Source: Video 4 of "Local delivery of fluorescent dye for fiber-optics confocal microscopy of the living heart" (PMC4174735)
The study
The authors image isolated, arrested, Langendorff-perfused Sprague-Dawley rat hearts with a fiber-optics confocal microprobe, and compare two ways of supplying fluorescent dye: through the perfusate (a model of systemic injection) or from a foam-agarose carrier around the probe tip.

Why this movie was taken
It is an example of local delivery. A 1% agarose carrier loaded with fluorescein sodium touches the heart surface while the perfusate contains no dye. The region is taken to be right ventricular subepicardial myocardium (inferred from video order; the file has no label). Single grey channel: bright means dye, taken by the authors as extracellular space; dark means little dye, taken as cell interiors. Brightness and contrast were auto-adjusted. Focal depth is about 26 µm; the system acquires at 12 Hz with a 186 by 130 µm field. Movie playback timing is not stated. The blue scale bar has no printed length; if the whole field is shown, it is about 20 µm.

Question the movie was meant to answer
What tissue structures can be seen in the ventricle wall when dye is supplied locally, and how do they compare with those seen after dye perfusion?

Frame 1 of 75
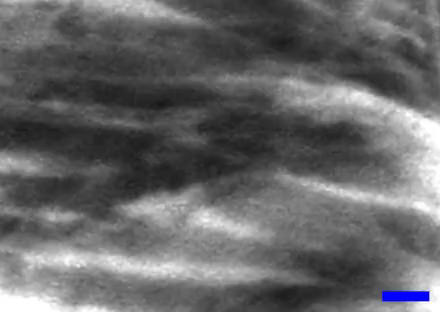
The heart wall here is a packed array of rod-shaped ventricular myocytes, typically 10–20 µm wide and about 100 µm long in rat, joined end to end and wrapped in collagen-bearing interstitium through which capillaries run. Normally these cells shorten together with each beat; here the heart is arrested, while perfusion continues through the coronaries. Fluorescein is small and charged, so from the agarose carrier it should diffuse across the epicardium into the extracellular clefts but enter intact myocytes poorly, while dye-free perfusate probably carries some away. The experiment asks whether this outside-in supply outlines the tissue as well as dye arriving through the vessels.

Dye has already reached the focal plane: elongated dye-poor profiles, roughly 10–20 µm across and mostly aligned, fit myocytes or small groups of them, separated by dye-filled interstitium. The dye-rich strips taper and merge between the cells, as a connected space would. A broader band curving around one dark profile is too wide for a simple intercellular cleft, so it may be a connective-tissue plane or a cleft cut obliquely. Finer strands beside it could be collagen. Capillaries cannot be identified with confidence, and with dye-free perfusate their lumens could be dark too. One frame cannot show whether dye is still accumulating.

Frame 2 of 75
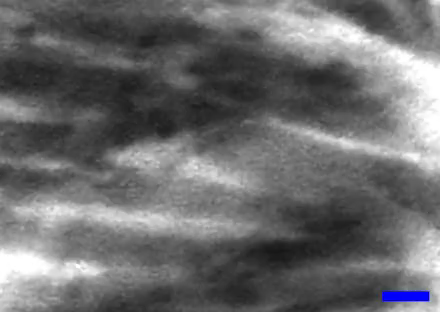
The myocardium moves as a unit relative to the probe: the same myocytes and dye-filled clefts shift by about 20 µm, roughly one cell width and mostly across the fibre axis, with their spacing and outlines nearly unchanged. Active shortening would draw features together along the myocytes, and no such deformation is evident, which fits an arrested heart. The movement is probably the probe being steered or the compliant wall sliding beneath it, though the frames cannot tell these apart.

Because the dye pattern travels with the cells, fluorescein is outlining spaces within the tissue rather than a film on the probe. Newly exposed myocardium shows the same arrangement, with a dye-rich pool narrowing to a cleft between dye-poor myocyte profiles, so local delivery has reached beyond the first view. The profiles remain dark, consistent with little dye entering the cells; auto-adjusted contrast prevents reading brightness as further dye uptake.

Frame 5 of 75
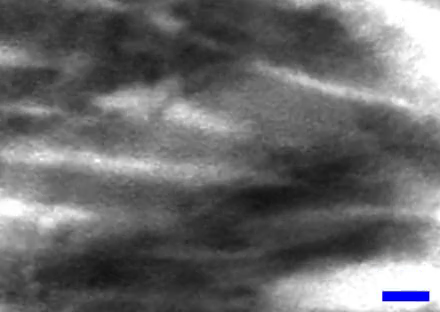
The myocardium keeps passing beneath the probe as one sheet, about another 20–25 µm across the fibre axis with a small slip along it, in steps that get smaller. The myocytes neither shorten nor spread apart, and a drift that fades without reversing looks like a settling probe or wall rather than a beat.

The movement exposes a dye-filled space beyond the myocyte layer, at least 70 µm long and 20 µm wide, bordered by a tapering dye-poor profile that is probably a myocyte. This is far wider than an ordinary cleft, so it may be a connective-tissue septum, a perivascular space or subepicardial tissue cut obliquely. It came into view from the edge, so its appearance does not show dye filling.

A lens-shaped profile between two clefts stays intermediate in dye signal. Out-of-focus interstitium above or below a myocyte is likelier than dye entry, though a leaky cell is possible. The neighbouring dye pool changes outline slightly, suggesting a small shift in depth.

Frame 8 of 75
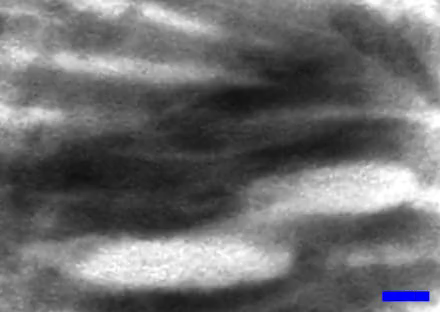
The myocardium travels about 40 µm farther across its fibre axis, with roughly 10 µm of slip along it. Two modest steps are followed by a much larger one, which weakens my earlier reading of a settling probe; deliberate steering or an abrupt tissue slip fits better. Clefts and dark myocyte profiles keep their spacing, so there is still no sign of contraction.

The travel also brings both ends of the wide dye-filled space into view: it is about 75 × 20 µm, and its far end is blunt. A second dye-rich body, a spindle about 90 × 20 µm, lies offset along the fibre direction, joined to it by a dimmer bridge. These are myocyte dimensions and orientation, so dye may have entered membrane-damaged myocytes. The authors' reading, extracellular dye, remains possible: pools in connective-tissue planes or perivascular spaces could be cut this way. Neighbouring profiles stay dark, so any dye entry would be confined to individual cells.

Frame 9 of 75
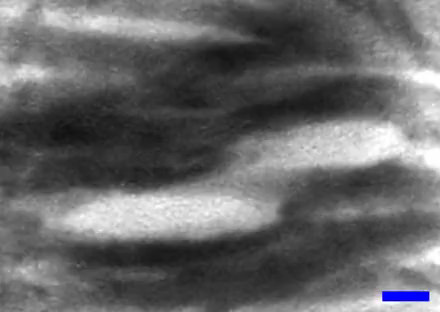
The myocardium slides another 17–20 µm across its fibre axis, with about 6 µm of slip along it, in the same direction as before. Myocytes and clefts keep their spacing and outlines, so this is still passive transport of arrested tissue beneath the probe.

The two dye-rich bodies come through with their shape and dimmer bridge unchanged, so they are stable structures in the wall. The spindle beyond the bridge now shows dye-poor profiles along both flanks, occupying a myocyte-sized place in the layer. This modestly supports dye-filled, membrane-damaged myocytes. If so, the bridge could be an end-to-end junction, since fluorescein can cross open gap junctions. Against this, the other body's blunt end merges with bright interstitium, as an extracellular pool would, and overlap in depth could imitate either arrangement.

A thin dye-rich sliver, about 20 × 4 µm, comes into view within the newly exposed dark tissue. It is probably an intercellular cleft; a capillary is not established.

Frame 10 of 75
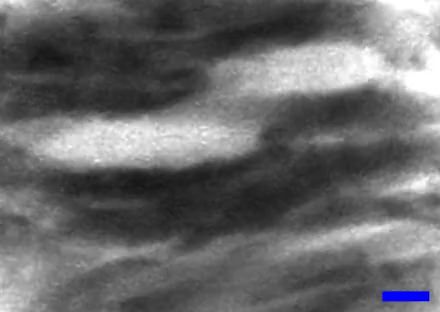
The myocardium slides about 30 µm farther across its fibre axis, with roughly 9 µm of slip along it. The dye-rich bodies, their bridge and the thin sliver travel together without shortening, so the tissue still moves passively. The sliver's persistence supports a real cleft between closely packed myocytes.

The travel exposes the layer beyond the spindle: a dark band about 30 µm thick, probably two or more myocytes, then narrow dye-filled clefts that taper and merge between profiles roughly 10 µm wide. These myocytes tilt slightly relative to the spindle, and their intermediate signal probably comes from interstitium above or below them. Ordinary interstitium therefore looks much thinner than the spindle, which keeps dye-filled damaged myocytes plausible. Both bodies are also dimmer than the pool beside the blunt one, as partial dye entry might produce, though an extracellular space only partly within the focal plane would look similar. Their fine grain changes between frames, so it cannot be read as striations or T-tubules.

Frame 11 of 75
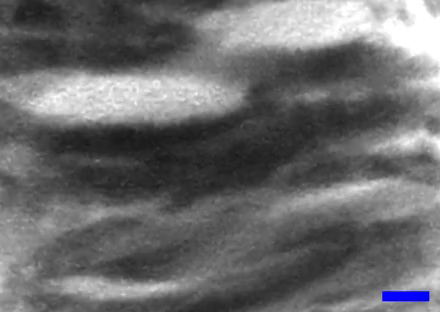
The myocardium slides about 19 µm farther across its fibre axis, with roughly 6 µm of slip along it, continuing the same passive travel. The dye-rich spindle keeps its length and width, and neighbouring myocytes do not shorten, so the arrested tissue still moves as one sheet.

The newly exposed layer contains a dye-rich, tapering strip about 55 × 8 µm, curving beneath a dye-poor, lens-shaped profile that is probably a myocyte cut obliquely. Its curvature follows that neighbour, as extracellular fluid between cells would, and its width lies between the narrow clefts and the 20 µm spindle. Interstitial spaces therefore vary more than my last note allowed, which slightly weakens the case for dye-filled damaged myocytes without excluding it. A thin cell or a vessel is possible, but no wall or flow identifies a capillary.

Several dark profiles here remain tilted relative to the spindle, probably reflecting local differences in fibre direction or in the angle of the optical section.

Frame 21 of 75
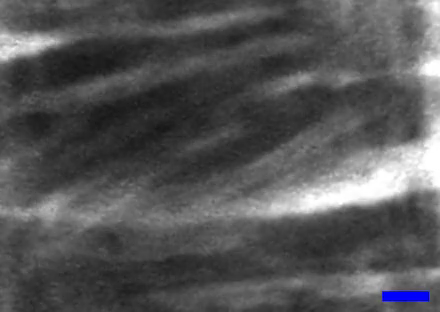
The probe now samples a new myocyte neighbourhood. The tissue nearly pauses, then slides roughly 200 µm across its fibre axis in uneven steps, carrying both dye-rich bodies out of view. Clefts followed between frames keep their outlines, so there is no sign of contraction. The stop-and-go travel favours steering over a settling wall.

Closely packed, dye-poor myocytes occupy this region, separated by clefts only a few micrometres wide, some forking as a connected interstitium would. The upper myocytes tilt up to about 20°, while those beyond a brighter gap lie flatter. This gap, up to about 15 µm thick, thins into a faint strand spanning the field; it is probably a connective-tissue plane between myocyte layers, which other work describes in ventricular wall.

A wide dye-filled space continuous with thin clefts strengthens the extracellular reading. It does not settle the isolated spindle, but no complete counterpart appears here, so any dye-filled damaged myocytes would be sparse. The abrupt dark ends near the field border may be an edge effect, not intercalated discs.

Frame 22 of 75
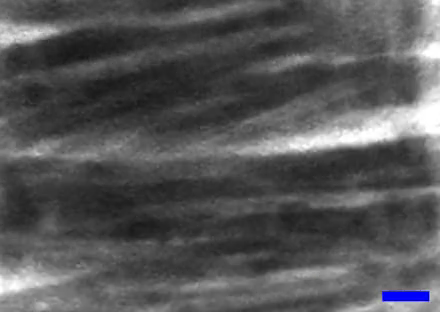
The myocardium slides across its fibre axis again, and its layers now appear to move very unequally: the upper myocytes shift about 5–8 µm, the broad dye-filled gap about 18–25 µm, and the cleft beyond it about 35 µm. Cells and clefts therefore look thinner and flatter, with no matching lengthening along the fibres. Contraction should shorten and thicken myocytes, so it does not explain this. Tissue moving during a line-by-line scan probably does, since milder graded shifts accompanied earlier slides; transverse squeezing by the probe remains possible. My last note's 20° tilt and 15 µm gap are therefore only approximate.

The gap keeps its continuous taper into a thin strand, supporting a stable plane between myocyte layers. Newly exposed myocytes beyond it run nearly parallel and remain dye-poor, with narrow clefts and another tapering dye-rich space between them. Local delivery thus outlines interstitium here too, with no clear dye-filled myocyte.

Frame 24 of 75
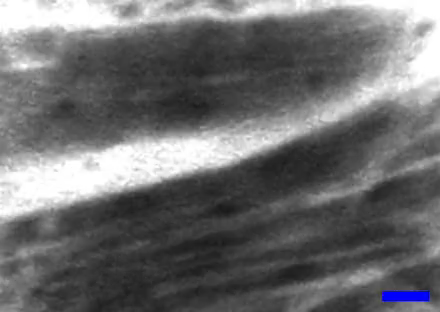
The probe now crosses a boundary between myocyte bundles. A dye-poor wedge, about 35–50 µm thick and so perhaps several myocytes, ends between two dye-rich spaces that merge around its tip, while a layer with narrow, steeper clefts lies beyond. Merging connective-tissue planes around a bundle edge fit best; other work describes such planes dividing ventricular muscle into bundles and sheets. Continuity with the interstitium and a width up to about 20 µm argue against one damaged, dye-filled cell, and dye-free perfusate makes a vessel lumen less likely, though a perivascular space is possible.

The wedge and its flanking planes slide together, about 40–60 µm across the fibre axis. The wedge appears to thicken without clear shortening along the fibres, so scan distortion is likelier than contraction. Few clefts show inside it, perhaps because its myocytes are tightly packed or cut obliquely. The earlier jump is too large to match this boundary confidently to the previous gap.

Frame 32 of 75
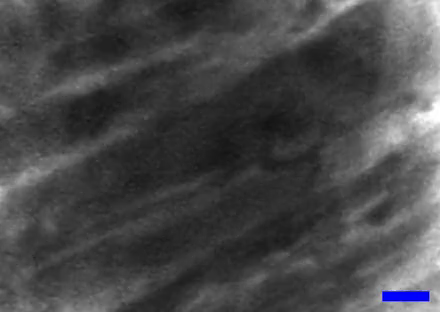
The probe jumps to another closely packed myocyte layer, where the tissue nearly pauses; one part of the field slips about 4 µm back and then partly returns, while another drifts about 2 µm the other way. It next slides about 70 µm, obliquely to the fibres: roughly 55 µm across them and 40 µm along them. The myocytes and clefts keep their spacing during this travel, and the small reversal shows no shortening, so steering or slip still fits better than a beat.

These myocytes run about 25–30° to the scan direction, separated by thin, merging clefts. No plane like those around the previous wedge crosses them, so local dye resolves interstitium within bundles as well as between them. A hook-shaped dye-rich line, about 18 × 10 µm with a darker rim, enters and travels with the tissue. It may be a cleft curving around a cell end or a small vessel; neither is established.

A small dye-poor profile within brighter interstitium could be a thin cell or a vessel holding dye-free perfusate. One faint bright patch stays put while the myocytes move, so it belongs to the probe, qualifying my early rejection of probe-borne signal.

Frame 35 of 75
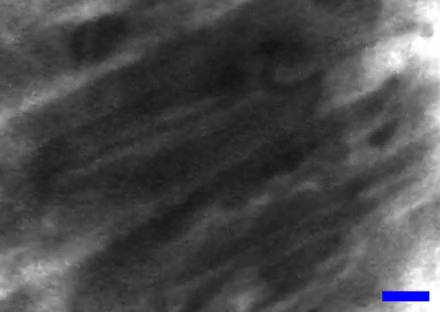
The arrested myocardium is still carried passively beneath the probe, about 32 µm farther: roughly 20 µm in one step, then two of 6–7 µm. Because these myocytes lie about 30° to the scan direction, the movement is oblique to them, about 27 µm across the fibres and 17 µm along them. Myocytes and their clefts keep their outlines and spacing, so nothing suggests contraction.

The hook-shaped line and the small dye-poor profile, about 15 × 8 µm, both travel with the myocytes, so both belong to the tissue. The hook's dark rim is now clearer and about 4–5 µm wide, near capillary calibre. It could be a curved vessel filled with dye-free perfusate, but a thin cell process or image processing could also produce it, and no flow is seen. The small profile may be an obliquely cut cell or a vessel.

A large dye-rich space tapers into clefts around pointed myocyte profiles, as connected interstitium would. The outer field stays brighter as different tissue passes, so its brightness there probably partly reflects the probe rather than extra dye.

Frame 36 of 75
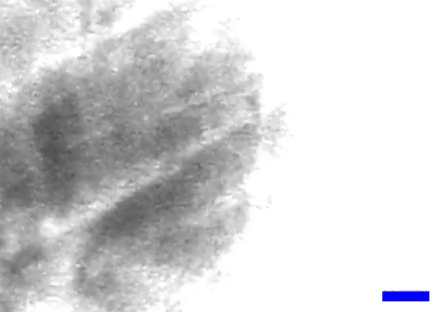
The sudden brightening is unlikely to be dye filling the myocardium. Myocytes and clefts brighten together within one frame, whereas fluorescein diffuses only about 8 µm in water during a 1/12 s acquisition, if this is a single acquisition step. Display rescaling alone does not fit either: the brightening rises toward one side, so myocytes that were the darker end as bright as those that were the brighter, and about half the field saturates. The probe has more probably shifted, letting dye-rich fluid or carrier gel add light unevenly over the tissue. Brightness therefore cannot measure uptake, and sudden myocyte leakage is not supported.

The myocytes meanwhile keep sliding, about 17 µm farther in the same direction. One dye-poor profile, probably a myocyte about 15 µm thick, is still outlined by a tapering dye-rich cleft nearly 100 µm long; this pair is probably the pool edge and dark band seen before. A dark patch nearby is carried along with them, so it is tissue, whereas the probe-borne bright patch stays put and now overlaps the cleft. Saturation hides much of the field, leaving the hook and small profile untestable here.

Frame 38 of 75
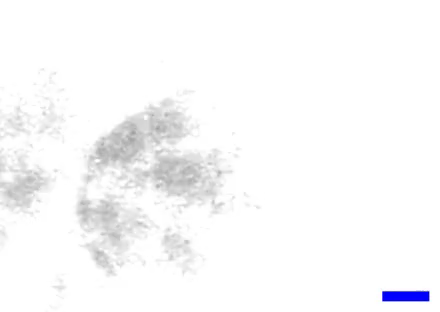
The myocyte layer almost vanishes: after one frame of near-total saturation, only dye-poor patches about 15–30 µm across show through, with no fibre direction readable between them. Myocytes would have to fill with dye almost together to erase this contrast, and neither diffusion nor membrane leakage makes that likely so quickly. More probably the probe has slipped, or partly lost contact, so that dye-rich fluid or carrier gel lies in or near the focal plane and swamps the tissue signal.

A smooth arc, roughly 65–70 µm long, borders some patches. It lies about where the pointed end and cleft edge of the last dye-poor profile would be after another 30 µm of the same slide, so it is probably that myocyte group's outline seen through the glare, although a tissue fold or fluid boundary is possible. If so, the tissue was still there and still moving. Nothing here measures dye uptake or tests contraction.

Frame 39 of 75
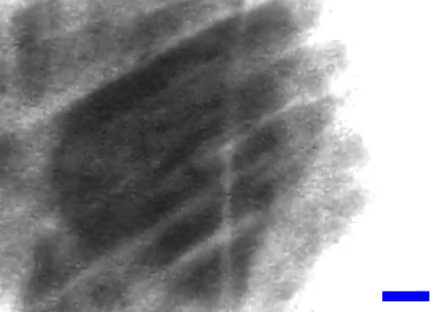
The myocardium is back in the focal plane after two frames dominated by glare, and it is the same neighbourhood as before. The straight cleft and the dye-poor profile beneath it reappear about 45–50 µm farther along the earlier slide. Dye-poor myocytes again contrast with dye-filled clefts, so general cell leakage did not cause the brightening. Such fast recovery of the same cells supports altered probe contact or depth; the remaining saturation along one side could be dye-rich fluid where contact is incomplete.

The fibres still run about 30° to the scan direction. The profile widens into a dark block about 60 µm thick, probably several closely packed myocytes, with only faint internal clefts; beside it, brighter clefts separate profiles roughly 10–15 µm wide. A dye-rich line, about 4 µm wide and 65 µm long, cuts steeply across several of them and meets their clefts. It could be a transverse cleft, stepped cell ends or a perivascular space, but its alignment with the scan axis makes a probe or scan artefact possible. The block's blunt ends lie in the brighter margins, so they need not be cell ends.

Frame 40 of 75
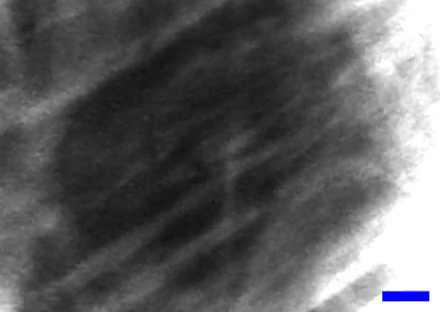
Myocardium re-emerges from the saturated margin as the dye glare withdraws roughly 20–25 µm, faster than dye could plausibly wash out of the clefts. Re-established probe contact, squeezing dye-rich fluid aside, is likelier, though display rescaling may contribute to the general darkening. The large dye-poor block now continues well beyond its former blunt end, confirming that this end was not a cell boundary. Beyond the remaining glare, a dye-poor strip runs parallel to the fibres, probably another myocyte.

The clefts away from the glare hardly move, whereas those nearer it do not all match their earlier positions. That fits a local change in contact or depth, with no clear contraction.

The steep dye-rich line has lost its long extensions, which probably lie at a slightly different depth now that contact has changed; a scan artefact is not excluded. A segment about 30 µm long still bridges neighbouring clefts and could be interstitium around stepped myocyte ends; an intercalated disc is not established.

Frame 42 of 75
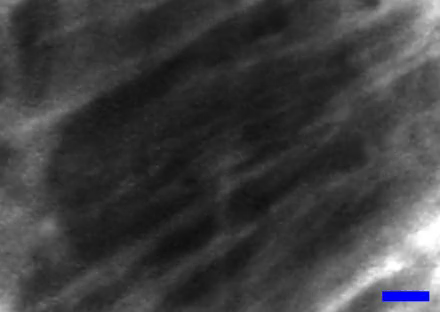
The probe has probably regained close contact with the arrested wall, bringing myocytes and interstitium under the former glare back into view. The glare retreats only slightly at first, then largely clears in the next frame; squeezed-out fluid or a change in depth fits this better than dye washing out of the tissue. A dye-rich cleft about 70 µm long now runs parallel to the fibres where saturation hid it. The remaining brightest band also follows the myocytes and is probably an interstitial plane between layers.

As the glare clears, the tissue slides back about 7 µm, opposite to its earlier travel, without shortening. The steep bridge moves with it but dims, which supports a tissue structure rather than a probe artefact, now slightly out of focus. One dye-poor profile keeps its blunt end after the glare clears, so it may be a true myocyte end, though an oblique cut remains possible. At the opposite margin the large block's rounded border and a dark patch share this small movement, so both are probably tissue, whereas the small bright patch beside them stays put and belongs to the probe.

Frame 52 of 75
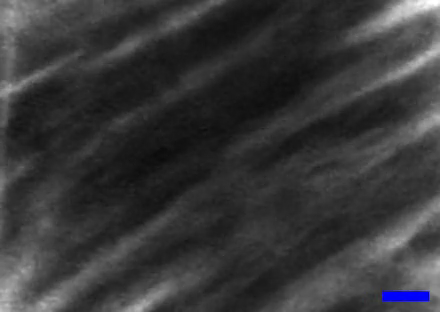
The arrested myocardium now slides obliquely to its fibres, about 65 µm along them and about 70 µm across them. A steep dye-rich line serves as a landmark and travels about 90 µm along the scan axis. Late in this travel the line and the clefts it meets shift together without visible shortening, so this is still passive transport.

The line regains its long extension, at least 80 µm, and moves with the cells, so it belongs to the tissue throughout. It crosses several myocytes and brightens where it meets their clefts. It could be interstitium around a crossing vessel or a connective-tissue strand just above or below them. The dark block's rounded border also moves with the myocytes until it leaves the field, so it is a real boundary of that group.

Beyond the line, dye-rich clefts run alongside dye-poor myocytes with few clear end boundaries. Intercalated-disc gaps, known to be far below this resolution, would hold too little dye to show. A round dye-poor profile, about 6–9 µm, briefly appears within interstitium; it may be a dye-free vessel or a small cell.

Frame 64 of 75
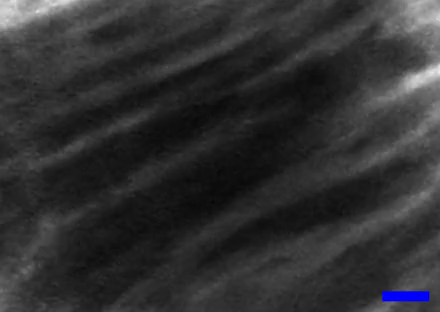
The arrested wall lies almost still beneath the probe, then reverses its earlier travel: in four consecutive frames it slides about 53 µm, in steps of 7, 15, 22 and 8 µm, or roughly 43 µm across its fibre axis and 30 µm along it. It then pauses and slips back about 15 µm. The clefts keep their spacing through this return and the myocytes show no shortening, so steering followed by recoil or a small probe shift is likelier than a beat.

The advance uncovers a dye-rich region about 25–30 µm thick with a straight border parallel to the fibres. Because it enters and retreats with the myocytes, it is probably a broad connective-tissue plane or fluid at a layer boundary, not newly accumulated dye. A dye-poor profile beside it, about 15–20 × 5–7 µm, lies close to where the summed displacements place the small profile seen near the hook before the glare, so it is probably the same one. Persisting dark at one place, it is an obliquely cut cell or a vessel carrying dye-free perfusate rather than something passing through.

Between the clefts, myocytes stay dye-poor, with no sign of widespread dye entry. One bright patch barely moves as clefts pass it, so it belongs to the probe, although it now appears joined to a cleft.

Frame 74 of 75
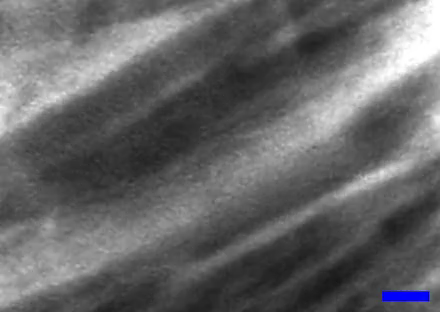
The arrested wall first lies almost still, then moves about 117 µm in five successive steps of roughly 38, 32, 19, 6 and 23 µm. The path is again the reverse of the early slide and oblique to the fibres, about 100 µm across them and 55 µm along them. The small dye-poor profile and the straight border beside it travel together for much of this, with no clear shortening, so renewed steering or slip explains the burst better than a beat.

The advance shows what lies beyond that border: a continuous dye-rich band, roughly 20–35 µm thick and spanning the field, sandwiched between myocyte layers. Its parallel course and two tissue borders favour a connective-tissue plane over free fluid at the surface. Beyond it, a dye-poor block about 35–40 µm thick, probably several myocytes split by a thin cleft, ends bluntly between this plane and a second dye-rich space. Sheets about 4–5 myocytes thick with cleavage planes between them are described in ventricular muscle (PMC3526796).

This is almost certainly a revisit rather than a second example: block, dye-rich space and small profile recur in the order seen beside the hook before the glare, where the summed displacements place them. There the block seemed to continue past its present blunt end and the space looked narrower, so a small change in depth probably alters both. The general brightening accompanies new tissue and autoscaled contrast, so it does not measure uptake.

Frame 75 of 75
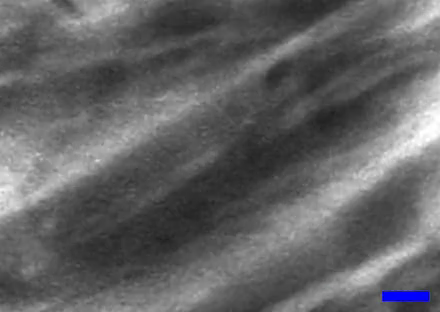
The arrested wall slides about another 30 µm across its fibre axis, with roughly 10 µm of slip along it, and ends on a junction between myocyte layers. The dye-poor block, its thin internal cleft and the broad plane beside it travel together with little change in shape, so this is still passive movement. The block's blunt end keeps its form away from the field border, so it is not an edge effect, and dimmer dye-filled tissue around it seems to link the spaces on either side.

The second dye-rich space now shows its far border and tapers to a cleft under 10 µm wide. Beyond it, dye-poor myocytes run at a shallower angle, so it probably separates bundles of different fibre direction. A small dark profile beside this cleft could be a vessel or an obliquely cut cell.

Local dye thus outlines myocytes, clefts and broader planes, but not definite capillaries. Comparison with perfused dye requires the companion recordings.

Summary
Fluorescein from the agarose carrier fills spaces between arrested ventricular myocytes, while most myocytes stay comparatively dye-poor. The small, charged dye probably diffuses across the epicardium into connected interstitium, and dye-free perfusate may carry some away. Dye was already at the focal plane in frame 1, so its arrival was not recorded.

The wall moved passively beneath the probe, probably through steering and tissue slip. Frames 1–11 crossed myocytes and two large dye-rich bodies, frames 21–24 crossed layer boundaries, and frames 28–35 sampled closely packed myocytes. Glare hid much of the anatomy in frames 36–38. It brightened the field unevenly, and the same myocytes reappeared in frame 39 about 46 µm farther along the slide, so altered probe contact or depth is likelier than cell leakage. Frames 42–52 slid obliquely to the fibres. From frame 57 the travel reversed, and frames 60–75 almost certainly returned to tissue seen at the edge of frames 29–35, showing a broad plane between layers.

No contraction was evident. If each frame is one 12 Hz acquisition, the movie covers about 6 s, but its true timing is unknown. Autoscaled brightness cannot measure uptake.

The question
Partly answered. Local dye shows elongated myocytes or groups of them, their local direction, narrow branching clefts and broader planes that probably contain connective tissue. Frames 1, 10 and 32 show myocytes and clefts; frames 24 and 75 show bundle boundaries best. Blunt dark ends appear, but intercalated discs, T-tubules and individual capillaries are not established; a probe of this type is reported to section about 7 µm thick at 1.4 µm lateral resolution (PMC4725960). Small dark profiles in frames 32, 45 and 75 could be vessels carrying dye-free perfusate or obliquely cut cells; the one in frames 30–35 is probably seen again in frames 60–73, still dark.

This movie alone does not answer the comparison with perfused dye, because no perfused heart appears here. A later paper reports that carrier delivery showed tissue microstructure as effectively as systemic dye, with about 4.1 rather than 240 µg of dye over 8 min (PMC4725960). Companion Videos 1 and 2 show narrower bright lines that fork and cross-link between myocytes, as dye-filled capillaries might. They are unlabelled, so attributing them to perfused dye, or the difference to the delivery route, is a guess.

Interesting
Two dye-rich bodies about 20 µm wide, joined by a dimmer bridge (frames 8–11), have myocyte-like dimensions. They could be membrane-damaged myocytes or interstitial pools; I am unsure which. Propidium iodide, a membrane stain and a large extracellular dextran, imaged through depth, would separate these.

A dye-rich line at least 80 µm long crosses several myocytes and meets their clefts (frames 39–52). It moves with the tissue, so I am fairly confident it is anatomical. It could be perivascular interstitium or a connective-tissue strand, possibly a path for dye between clefts. Perfused lectin would test for a vessel, second-harmonic imaging for collagen, and focal photobleaching for dye exchange.

Broad dye-filled planes flank blunt-ended myocyte blocks, and fibre angle changes across one (frames 24 and 74–75). These are probably bundle boundaries, in keeping with the sheets about 4–5 myocytes thick described in ventricle (PMC3526796). The block in frames 74–75 seemed to continue past its blunt end when first passed, so such ends may depend on depth. The planes' width might also reflect perfusion oedema, which is a guess. Collagen imaging in three dimensions, repeated with different perfusate oncotic pressures, would test both ideas.

